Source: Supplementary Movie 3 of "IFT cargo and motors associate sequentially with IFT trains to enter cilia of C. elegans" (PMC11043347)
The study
The authores film single fluorescent IFT proteins in chemosensory cilia (PHA/PHB neurons, tail) of living, sedated young adult worms. A small window (about 10-15 µm) is lit strongly until the labelled protein already there has bleached, so only molecules newly arriving in it are seen.

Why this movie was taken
Most of the study's data were recorded at 6.6 frames per second; these wild-type examples were recorded faster, about 60 per second for kinesin-II and IFT dynein and 31 for OSM-3, to resolve brief movements. Four columns: A and B, kinesin-II (KAP-1::eGFP), two examples; C, IFT dynein (XBX-1::eGFP); D, OSM-3 (OSM-3::mCherry). Kinesin-II and OSM-3 are motors. All are shown in grey. Top row: still maximum projections, with dendrites and cilia labelled in A. Bottom row: the films, each with its own clock in seconds; clocks differ between panels and may restart. Arrowheads mark the site of the example events. Scale bar probably 2 µm, as in the companion movies; not confirmed here.

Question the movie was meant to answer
How do single molecules of each protein behave at and near the ciliary base, and does this differ between proteins?

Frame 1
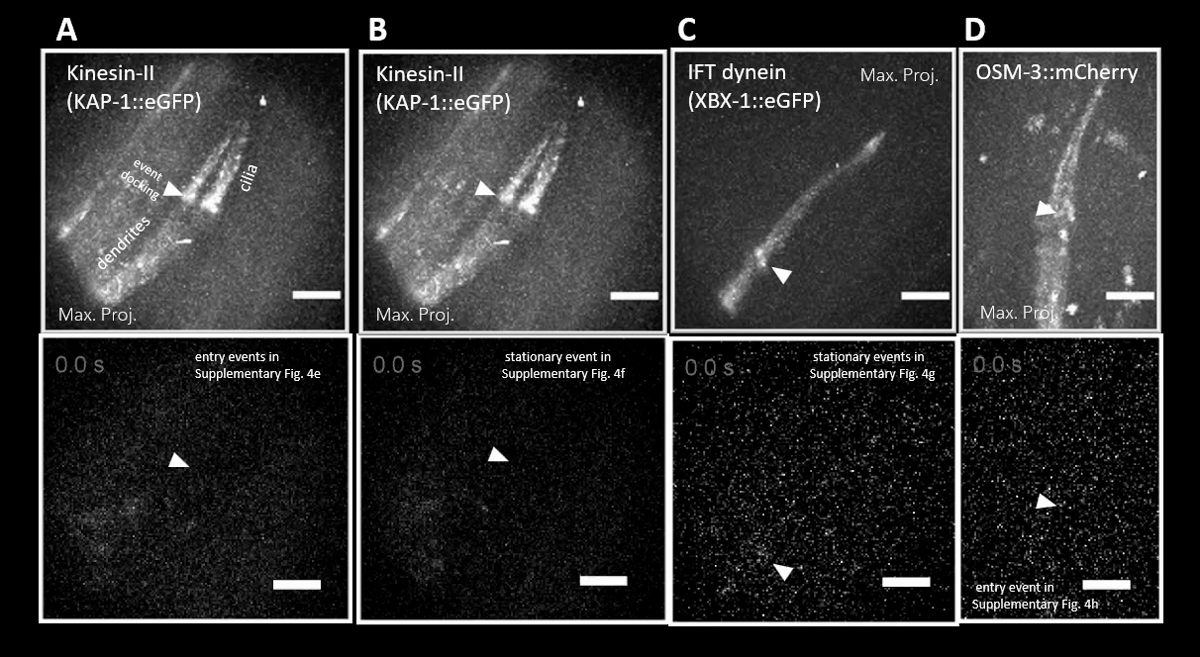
The chemosensory cilia of the PHA/PHB neurons grow from the ends of their dendrites, and everything they contain must be brought in through the ciliary base. From other work, IFT trains assemble there; kinesin-II carries them through the transition zone and along the proximal axoneme, handing over to OSM-3, which continues to the tip. IFT dynein rides outward as cargo, then drives trains back.

The projections sum many molecules over time and show where each protein goes. KAP-1 marks dendrites and a pair of cilia, and is strongest at the ciliary bases, consistent with kinesin-II loading and working there. XBX-1 runs from the base along the cilium, and OSM-3 occupies both dendrite and cilium. The experiment asks how single molecules reach trains: by diffusing up and docking, by pausing first, or by arriving already moving.

In the live films the cilia are nearly dark, as expected if the resident label has been bleached. Kinesin-II gives only a dim haze on the dendritic side, probably mobile molecules blurred together, and dynein a faint haze near its marked base. I cannot separate any OSM-3 molecule from noise. No docking or entry is visible yet; the "entry" and "stationary" labels only announce what was selected.

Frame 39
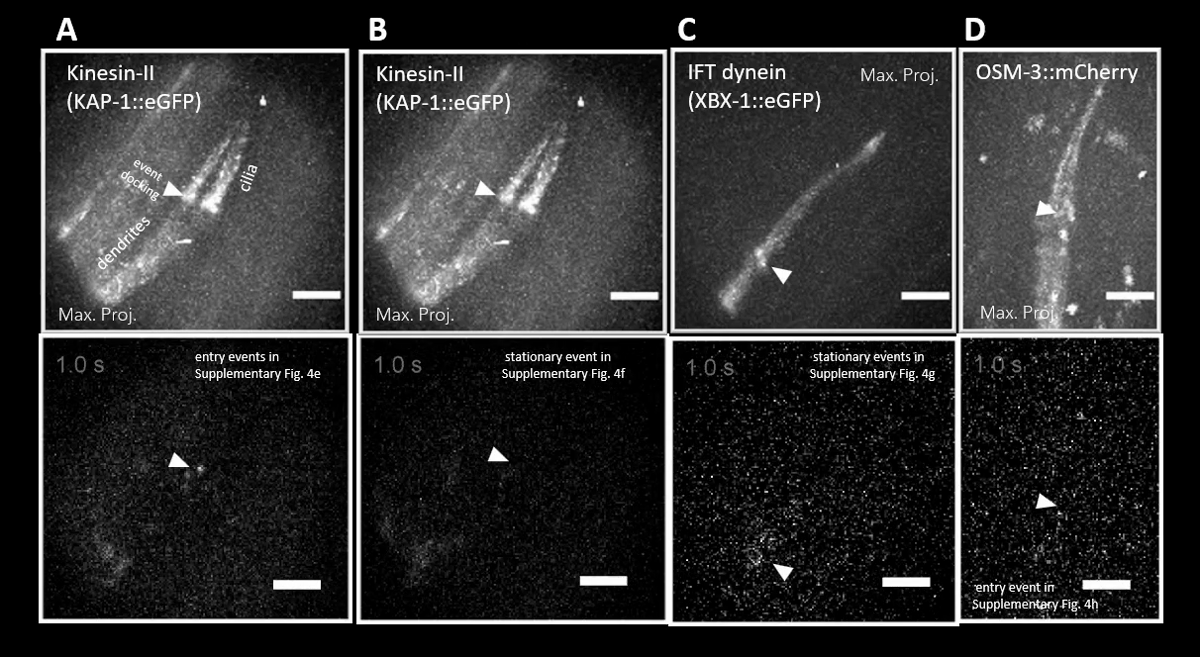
Kinesin-II is captured at the ciliary base and starts to creep into the cilium. In the first example, a KAP-1 spot appears beside the mark at about 0.2 s, stays put for about 0.2 s, then shifts outward by some 0.15 µm (if the bar is 2 µm) by 1.0 s. It dims near 0.5 s but never leaves its path, so this is probably one motor, docked on something that is beginning to move, such as a train. Below it the dendritic haze keeps changing shape, as expected of a mobile KAP-1 pool.

In the second example, one motor holds about 1 µm inside the cilium from 0.2 s, while KAP-1 signal wanders up from the dendrite and reaches the mark by about 0.8 s.

Dynein likewise drifts from about 1.5 µm back in the dendrite to just below its base by 0.8–0.9 s. The patches farther up the cilium shift too fast for IFT and are probably diffusion.

OSM-3 flickers in the dendrite. A faint patch moves outward in the cilium until 1.0 s, but its entry was not seen.

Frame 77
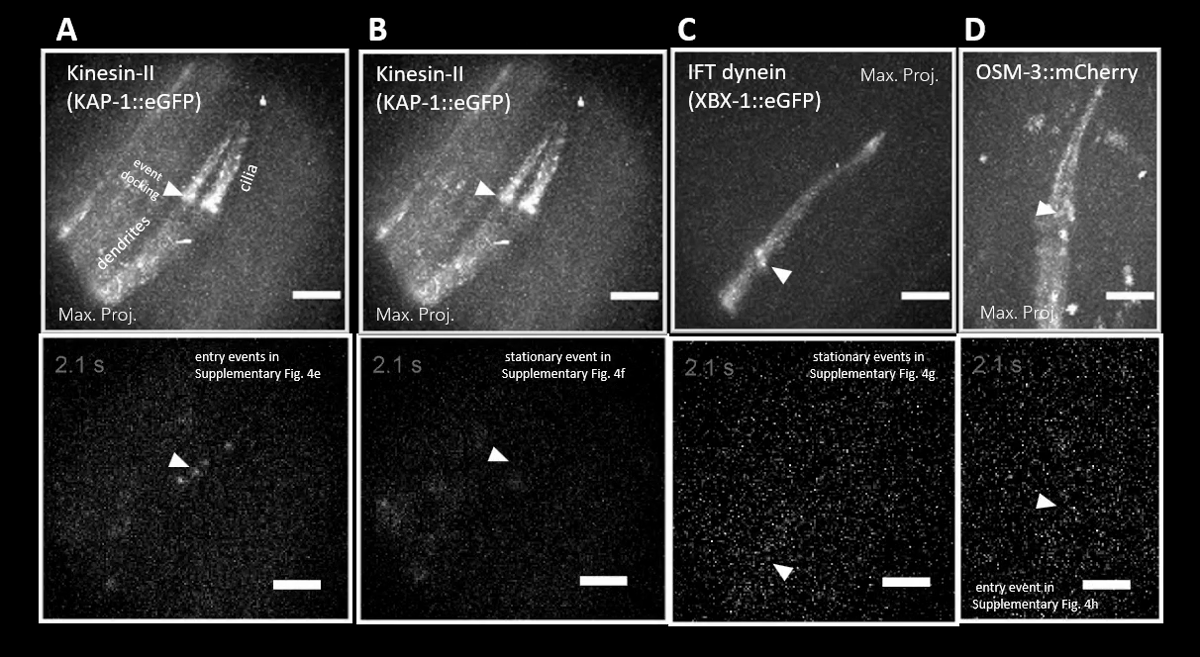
OSM-3 joins something already moving at the ciliary base and enters the cilium. A compact spot appears beside its mark at about 1.1 s and advances almost at once, reaching about 0.8 µm inside by 2.1 s (if the bar is 2 µm), roughly 0.8 µm/s. No pause longer than about 0.1 s is visible, as expected if the motor caught a departing train.

Kinesin-II is slower. In the first example, the docked KAP-1 motor goes on creeping inward, from about 0.15 to 0.45 µm. More motors gather: one sits at the base behind it from about 1.9 s, others wander on the dendritic side, and one is held at the neighbouring cilium's base from 1.8 s. The spot farther out in that cilium wavers to and fro, more like diffusion than a run.

In the second example, kinesin-II is fixed at the mark from about 1.1 s. At 1.5 s the sharp spot turns into a blurred patch on the dendritic side, which fits undocking rather than bleaching. Another motor shifts outward inside the cilium.

Dynein only loiters just below its base, without settling.

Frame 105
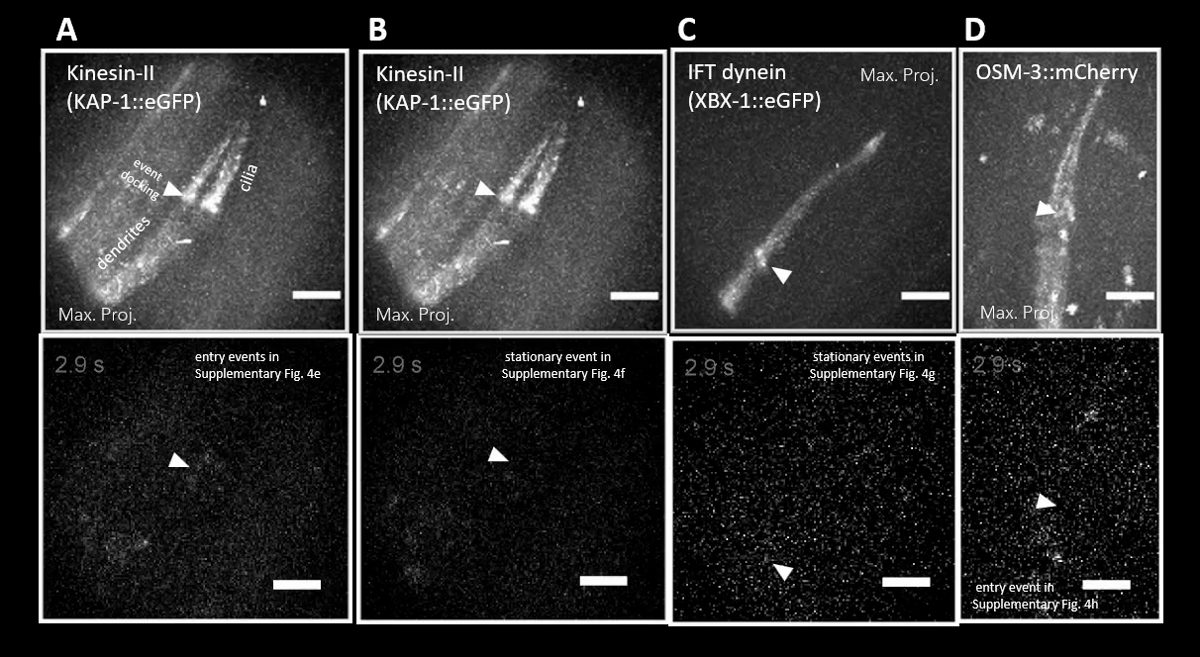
OSM-3 and kinesin-II are both travelling into their cilia, at very different speeds. The OSM-3 motor that entered runs on from about 0.8 to 1.8 µm past its mark (if the bar is 2 µm), about 1.2 µm/s. The first kinesin-II motor creeps only from about 0.45 to 0.7 µm, near 0.3 µm/s. That suits slow passage through the transition zone, where IFT trains are known to slow down (PMC5331336). A second KAP-1 motor near the same base begins to follow it. The rest of the crowd disperses: the motor held at the neighbouring cilium's base is gone after 2.4 s, and others blur away on the dendritic side.

In the second example, kinesin-II is caught at the mark again from 2.25 to 2.7 s, within about 0.2 µm of its earlier place. It then spreads toward the dendrite, so this too looks like undocking. This repeat suggests a local binding region, perhaps a waiting train.

Dynein signal first settles into a compact point at its mark at about 2.65 s, dim but fixed, a new capture.

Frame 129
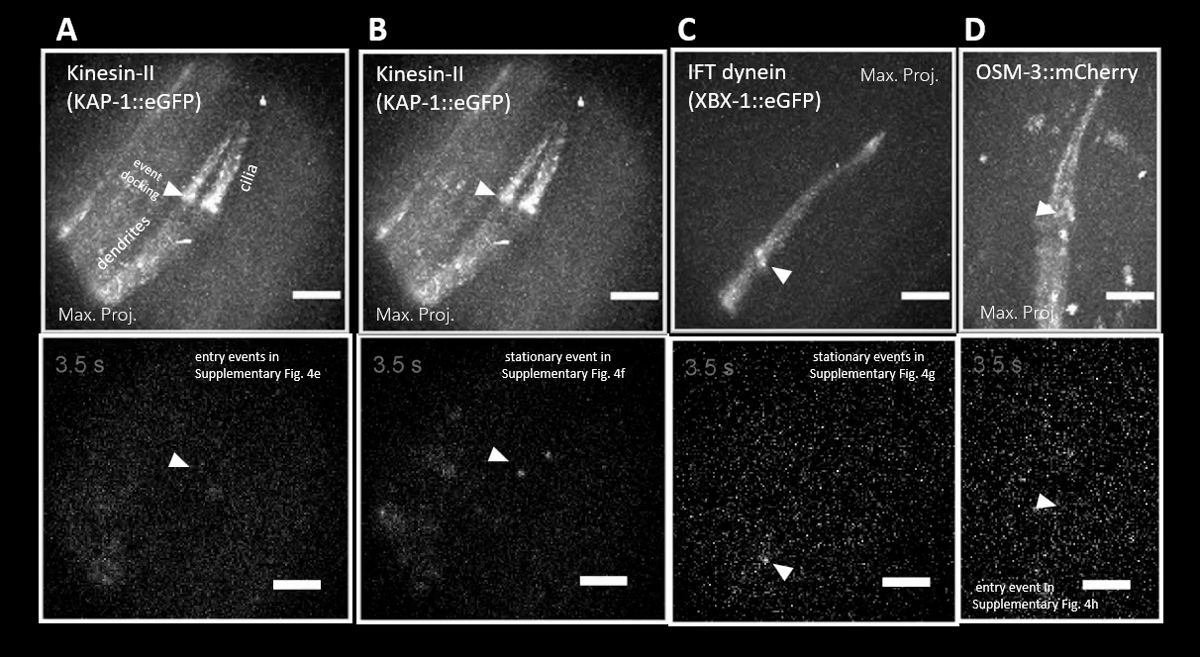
IFT dynein is now held steadily at its ciliary base, whereas both kinesins keep moving. The XBX-1 point at the mark keeps its place from 2.65 s through 3.5 s, despite dim moments, as expected of dynein docked on an assembling, still stationary train or on the base itself.

In the first example, the leading kinesin-II motor reaches nearly 0.9 µm inside (if the bar is 2 µm) and is lost at about 3.25 s, through bleaching or detachment. The second, following about half a micrometre behind, advances to about 0.3 µm and fades near 3.4 s. Both fit entry on trains.

In the second example, kinesin-II visits the mark at 2.9–3.0 s, blurs around it at 3.2–3.4 s, and forms a compact spot about 0.3 µm away at 3.5 s. These are short captures within a small region rather than at one exact point. A separate motor appears in the neighbouring cilium at 3.2 s and edges outward slightly.

OSM-3's run continues to about 2.5 µm past its mark, while other OSM-3 spreads and shifts in the dendrite near 3.1 s.

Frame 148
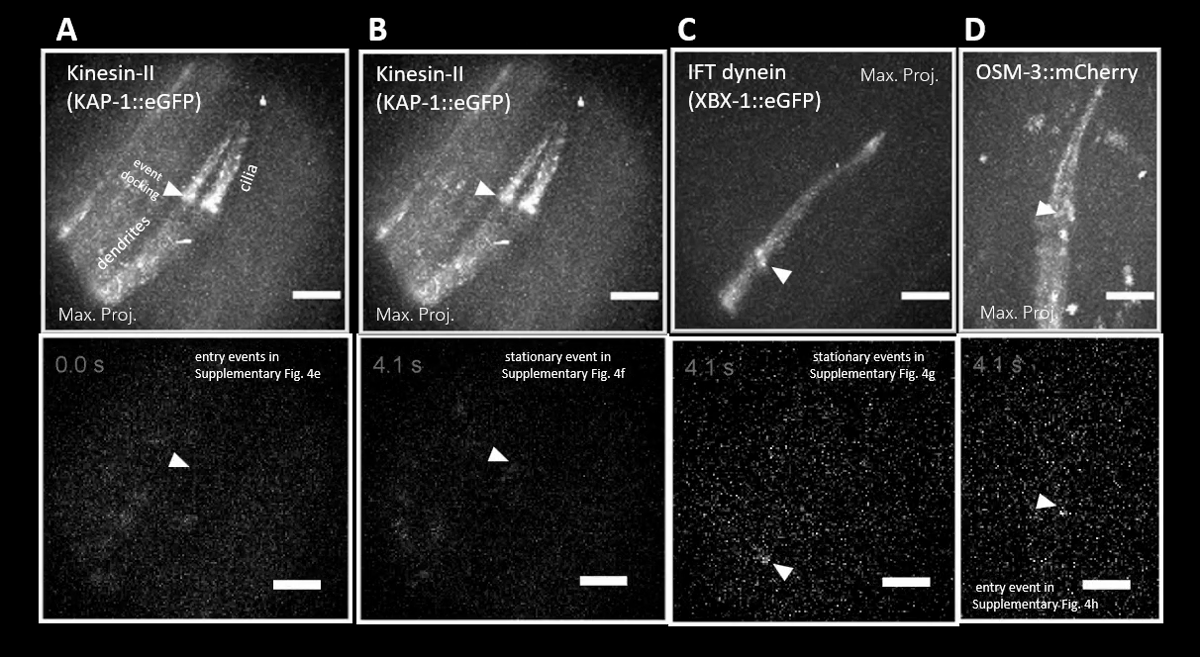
Kinesin-II travels farther along the cilium too, now faster than at the base. In the first example, a KAP-1 spot appears about 2.5 µm from the mark (if the bar is 2 µm), probably in the neighbouring cilium, and advances about 0.2 µm from 3.7 to 3.9 s. Near 0.8 µm/s, this would suit kinesin-II on a train beyond the transition zone; its entry was not seen. That film then restarts, so the spot's loss is not a release.

In the second example, the motor in the neighbouring cilium has moved outward about 0.25 µm by 3.8 s, near 0.45 µm/s. That is close to the 0.5 µm/s reported for kinesin-II in these cilia (PMC7018031). At the mark, a captured motor blurs back toward the dendrite after about 3.65 s.

Dynein stays fixed at its base until about 4.1 s, about one and a half seconds in all, without advancing.

OSM-3's run reaches about 3.3 µm past its mark. Behind it, faint signal beside the mark at 3.8–4.1 s may be another motor visiting the base.

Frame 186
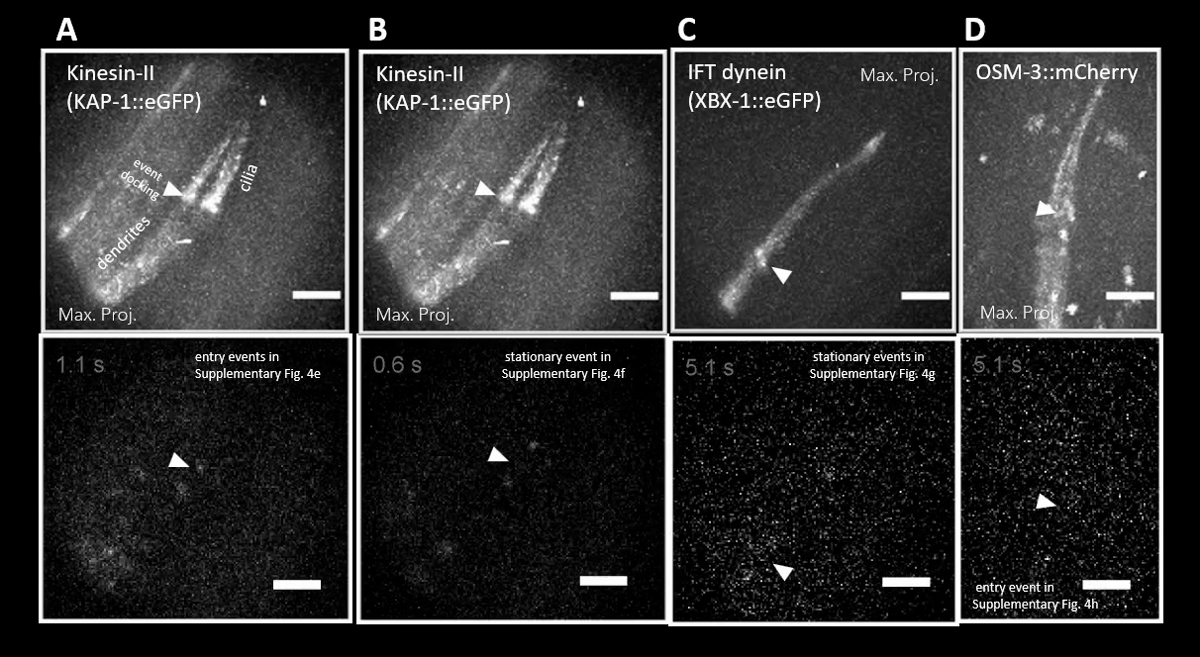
OSM-3 carries on along the cilium, from about 3.3 to 4.4 µm past its mark (if the bar is 2 µm), about 1.2 µm/s. It keeps one line, although it flickers. Motion this steady over several micrometres means active transport, not diffusion. The possible visitor at the base fades after 4.1 s, through release or bleaching.

Dynein leaves its mark abruptly at about 4.1 s, apart from a weak return near 4.3 s; bleaching or detachment would both look like this. It lingers about 2 µm back in the dendrite from 4.2 to 4.9 s, so dynein also collects below the base. Another dynein spot appears about 4.2 µm out along the cilium, briefly at 4.3 s and continuously from 4.6 s, and creeps outward to about 4.4 µm by 5.1 s. It may have been paused or on a slow train before picking up.

The kinesin-II films restart and replay. The first again shows the motor docking beside the mark and beginning its slow entry; the second, a motor held about 1 µm inside the cilium.

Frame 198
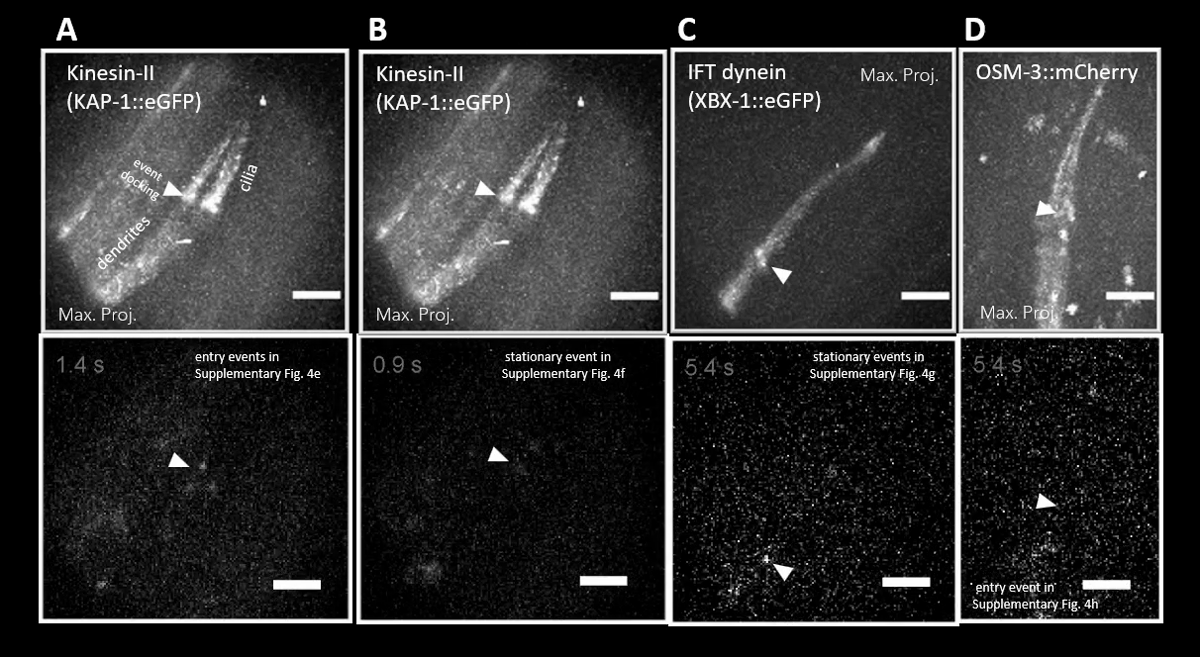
IFT dynein is caught at the ciliary base after arriving as a mobile molecule. XBX-1 signal moves up from about 1 µm below the mark (if the bar is 2 µm) at 5.05–5.1 s, blurs around the base, then condenses at about 5.25 s into a sharp point that stays in place through 5.4 s. It binds where the earlier dynein did, to within about 0.03 µm, which points to a fixed structure, such as a waiting train or the base itself, not chance slowing.

The dynein farther out is not held. It advances slowly from about 4.4 to 4.5 µm past the mark, the direction expected of dynein riding outward as cargo.

OSM-3's run continues in the distal cilium, from about 4.4 to 5.2 µm past its mark. Separate OSM-3 signal gathers just below the base by 5.4 s, a mobile dendritic supply.

The kinesin-II replays show the first motor creeping on into its cilium, and in the second the motor inside the cilium fading while another reaches the mark.

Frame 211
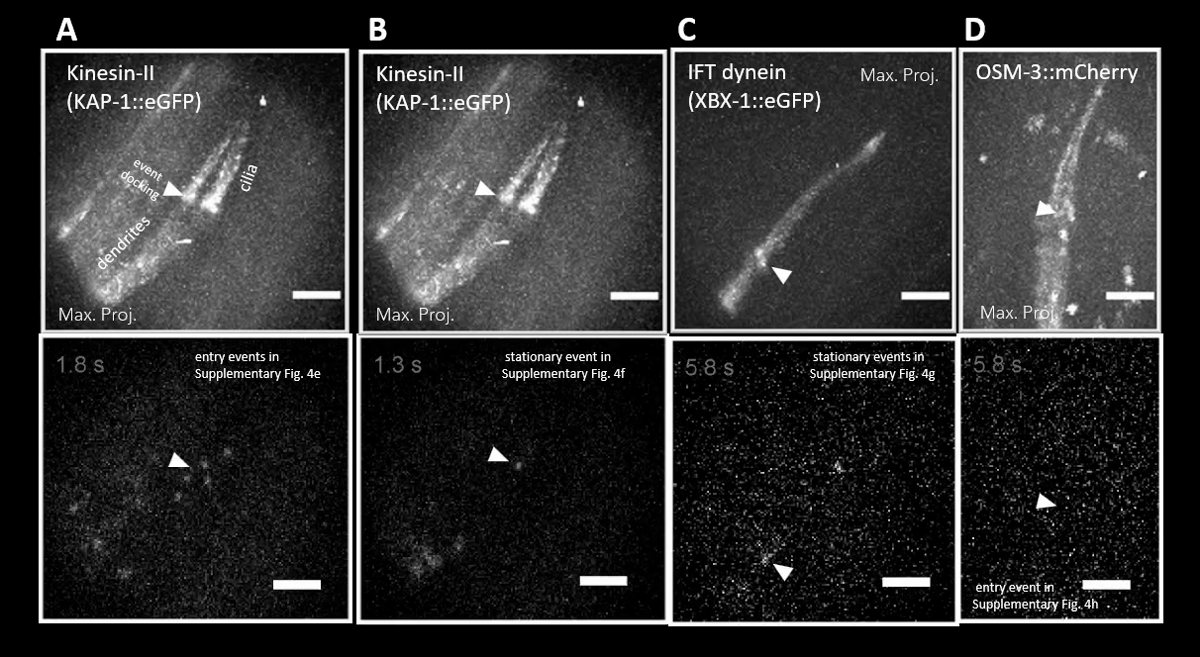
IFT dynein stays docked at the ciliary base while another dynein is carried outward. The XBX-1 point at the mark keeps its position, within about 0.03 µm (if the bar is 2 µm), through 5.8 s, with only a brief dimming near the end. Such immobility suits dynein loaded on a train that has not yet left. Farther out, the other dynein picks up speed and advances from about 4.5 to 4.9 µm past the mark, near 1 µm/s. That pace and direction fit outward IFT, with dynein as cargo.

OSM-3's run reaches about 5.5 µm past its mark at 5.6 s, near the end of the visible cilium, and becomes too faint to follow just before 5.8 s. It travelled this distance in about 4.5 s, quickening from roughly 0.8 µm/s near the base to about 1.4 µm/s in the distal part. Its loss could be bleaching, focus or release.

The first kinesin-II replay shows the motor creeping inward, with others flaring behind it near the base; the second shows a motor fixed at the mark from 1.1 s.

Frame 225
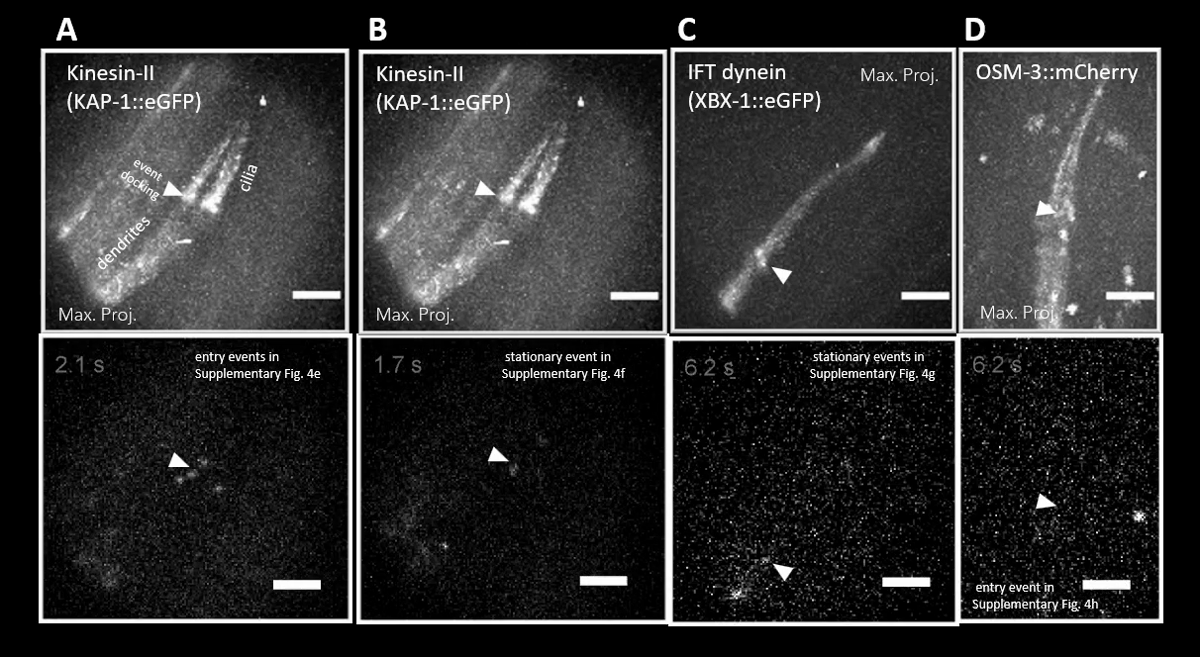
IFT dynein remains docked at the ciliary base, now for about a second, without measurable movement. The XBX-1 point dims near 5.8 and 6.1 s but recovers at exactly the same place each time, so one stably bound molecule is more likely than repeated captures. The signal about 2 µm back in the dendrite (if the bar is 2 µm) is a separate, mobile dynein.

The outer dynein travels on, from about 4.9 to 5.3 µm past the mark, near 1 µm/s. One dynein waiting at the base while another rides along the same cilium is as expected if each moves only when its train does.

OSM-3 no longer shows its traveller and only diffuse signal remains around the base. The bright point at 6.2 s lies outside the neuron, so it is not evidence of ciliary entry.

The kinesin-II replays repeat the first motor's slow entry with the crowd gathering behind it, and in the second the undocking from the mark after 1.5 s.

